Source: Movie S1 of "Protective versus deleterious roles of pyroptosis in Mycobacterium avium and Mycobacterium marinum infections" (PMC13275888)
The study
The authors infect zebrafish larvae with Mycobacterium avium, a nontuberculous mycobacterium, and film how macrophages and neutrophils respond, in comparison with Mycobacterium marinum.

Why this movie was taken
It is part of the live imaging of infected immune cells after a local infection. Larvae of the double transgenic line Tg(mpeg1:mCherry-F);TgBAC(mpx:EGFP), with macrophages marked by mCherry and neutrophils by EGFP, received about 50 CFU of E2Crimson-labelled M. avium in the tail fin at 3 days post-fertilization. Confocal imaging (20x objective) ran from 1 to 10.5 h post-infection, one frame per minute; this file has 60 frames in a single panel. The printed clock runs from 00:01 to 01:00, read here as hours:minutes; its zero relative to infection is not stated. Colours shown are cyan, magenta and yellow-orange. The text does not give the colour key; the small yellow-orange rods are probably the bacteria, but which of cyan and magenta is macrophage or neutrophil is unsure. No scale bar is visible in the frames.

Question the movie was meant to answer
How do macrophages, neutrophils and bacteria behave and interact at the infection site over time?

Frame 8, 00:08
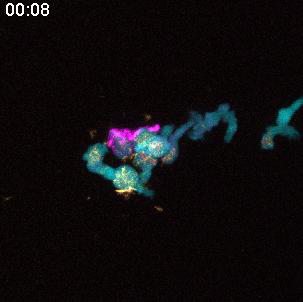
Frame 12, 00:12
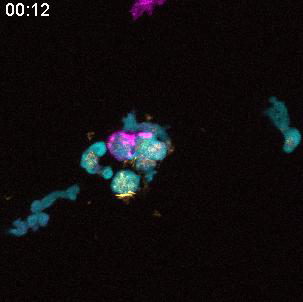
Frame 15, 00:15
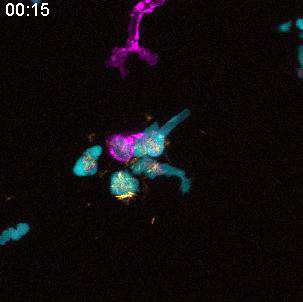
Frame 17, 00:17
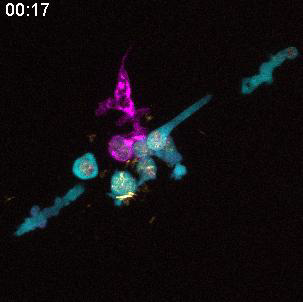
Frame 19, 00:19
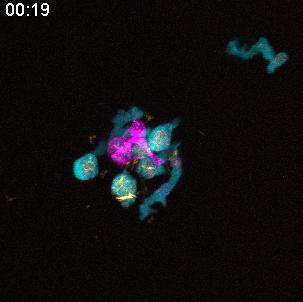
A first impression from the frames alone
Two macrophages in turn wrap whole neutrophils, so bacteria probably reach macrophages inside another phagocyte. Frames: a membrane cup becomes a closed ring twice (about frames 8-12 and 22-24). The second target visibly held bacteria and extended lobes until about frame 15; it then rounded up and was ringed about 7-8 min later. Its bacterial signal stays inside the ring. Inference: engulfment of an infected neutrophil transfers the bacteria without the macrophage having to capture free rods, and the short gap since active protrusion raises the question of whether the target was dying or was taken alive. Established knowledge: macrophages clear dying neutrophils; the timing and frequency for M. avium are not given in the background. Closure in depth is not shown.

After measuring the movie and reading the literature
Macrophages swallow whole neutrophils already carrying M. avium
In one zebrafish tail fin, two macrophages each wrap an entire bacteria-marked neutrophil, whose green dye then fades within minutes while most of the bacterial colour remains, an event the authors themselves show and count.

Macrophages at a Mycobacterium avium focus swallow whole neutrophils that already carry bacterial colour. Both events the first reader named are real, 2 of 2 in one larva, and they are the movie's own headline in the paper.

What could not be tested should come first. No z-stack, acid sensor, death marker or bacterial viability test is available, so closure in depth rests on indirect evidence and the authors' surfaces, while the cause of uptake and the fate of the bacteria are open.

Movies S3 and S4 are the same larva and minutes in nearly separate colours. The second event is clean. The outlying neutrophil was lobed at frame 14 and round by 16-17. Macrophage membrane covered none of it at frame 19, about half at 22 and all from 23 to 30. EGFP inside then fell with a half-time near 2.5 min. The first event's ring closes at about frames 14-16, not 8-12, by eye only, because the macrophage body defeats the score; that neutrophil was already dim. None of three unwrapped neighbours lost more than about a quarter of its EGFP in any ten minutes, against three quarters for the second target. Yellow mostly remained at frame 40, though it declined later, as it also did in an unwrapped cell.

A sealed, acidifying phagosome explains this best, but that step is inference. The authors' 3D panels outline the same cells enclosed by macrophages.

The interpretation is partly supported. In these two cases, if the grainy yellow is bacteria as the authors take it, the bacteria entered macrophages inside a neutrophil. That this is the usual or main route is not shown; the authors count one third of 29 infected neutrophils engulfed, from none to about three quarters per larva. Whether the second neutrophil was dying cannot be told. It had not lysed, yet it rounded 6-7 min before closure. A heavily loaded round neighbour was only partly covered within the hour; its later fate is unknown, since the cell beside the rods has no green in S2.

The paper states the finding in a section heading, arrows both cells in Fig. 2a and counts it in Fig. 2c. Fig. S3, a further example, could be read only as a legend. The nearest outside result, Pazhakh and colleagues (PMC6746390), showed macrophages swallowing whole bead-laden neutrophils with the same rapid EGFP loss.

The finding is correct, already reported and of a known kind. Only a timing detail from one cell is added.

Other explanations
1. Macrophage only above or below the neutrophil: about 3% for target 2, 8% for target 1. For: maximum projection. Against: coverage 1.00 for eight frames (target 2) and cell-specific EGFP loss in both.

2. Bleaching, focus or display scaling: under 2% as the cause of the fast fade. For: yellow and late EGFP also drift slowly in the unwrapped bottom cell. Against: 0 of 3 neighbours lost more than about 25% of EGFP in any 10 min.

3. EGFP lost by neutrophil lysis or proteolysis rather than acid: about 15%. It would not contradict engulfment. For: target 1 was dim beforehand. Against: target 2 was full until closure and faded as an intact disc. Needs a pH sensor or dead-cell dye.

4. Live shuttling of bacteria without swallowing the donor: under 3%. Against: in 2 of 2 the donor is enclosed and does not leave.

5. Yellow is autofluorescence or crosstalk: about 10%. For: it is grainy, not resolved rods, and weak grain occurs in uropods of moving neutrophils. Against: large differences between cells; the authors segment it as M. avium.

6. Rounding and load suffice for prompt uptake: not supported within this hour. The bottom cell, heavily loaded and round, is partly covered at frames 31-38 without a complete ring or fast fade. Its later fate is unknown: in S2 the cell beside the bright rods has no cyan by 04:26, so it may have been engulfed or have died later, and the authors' track 8 cannot be taken as proof that it survived.

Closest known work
Nearest: PMC13275888, the source (opened): the same two events, interpreted the same way and counted. New here: only the timing in one cell (rounding to ring 6-7 min) and the EGFP fade.

Next: PMC6746390 (Pazhakh 2019, opened at passages): macrophages efferocytose whole bead-laden mpx:EGFP neutrophils; EGFP is rapidly lost and the bead label persists, most likely through acidification (S3 Fig, S5 Movie). Same behaviour, reporter and cargo retention; differs in cargo. Its live fungal shuttling, where the donor walks away, does not match.

PMC12443744 (Francisella, human cells, opened at passages): viable infected neutrophils are taken up by macrophages and pass the infection on; its discussion lists M. tuberculosis among earlier examples. Differs: in vitro, other pathogen.

PMC3764221 (Shigella zebrafish, opened at passages): the reverse, neutrophils engulfing dead infected macrophages.

Seen in search only: PMC9890051 (M. avium zebrafish model), PMC11024195 (epHero acid-sensing probe).

Nothing beyond a small timing detail is left as new.

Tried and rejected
- Sector ring score for target 1: inconclusive (maximum about 0.6); closure judged by eye in S3.
- min(R,G) as a bacterial proxy: gave nan and mixed colours; replaced by linear unmixing.
- Global drift correction: windows disagreed; regions were followed by hand and refined.
- Target 2 shape before frame 14: merged with other cells, not used; frame 18 also merged.
- The claim that the bottom neutrophil survived to frame 480 on the basis of track 8 was dropped: the track overlays hide the cell and S2 shows no cyan in the cell beside the rods.
- Further engulfments after frame 60: overlays hide the cells; no claim.
- Viewing Figs S2 and S3: not possible.

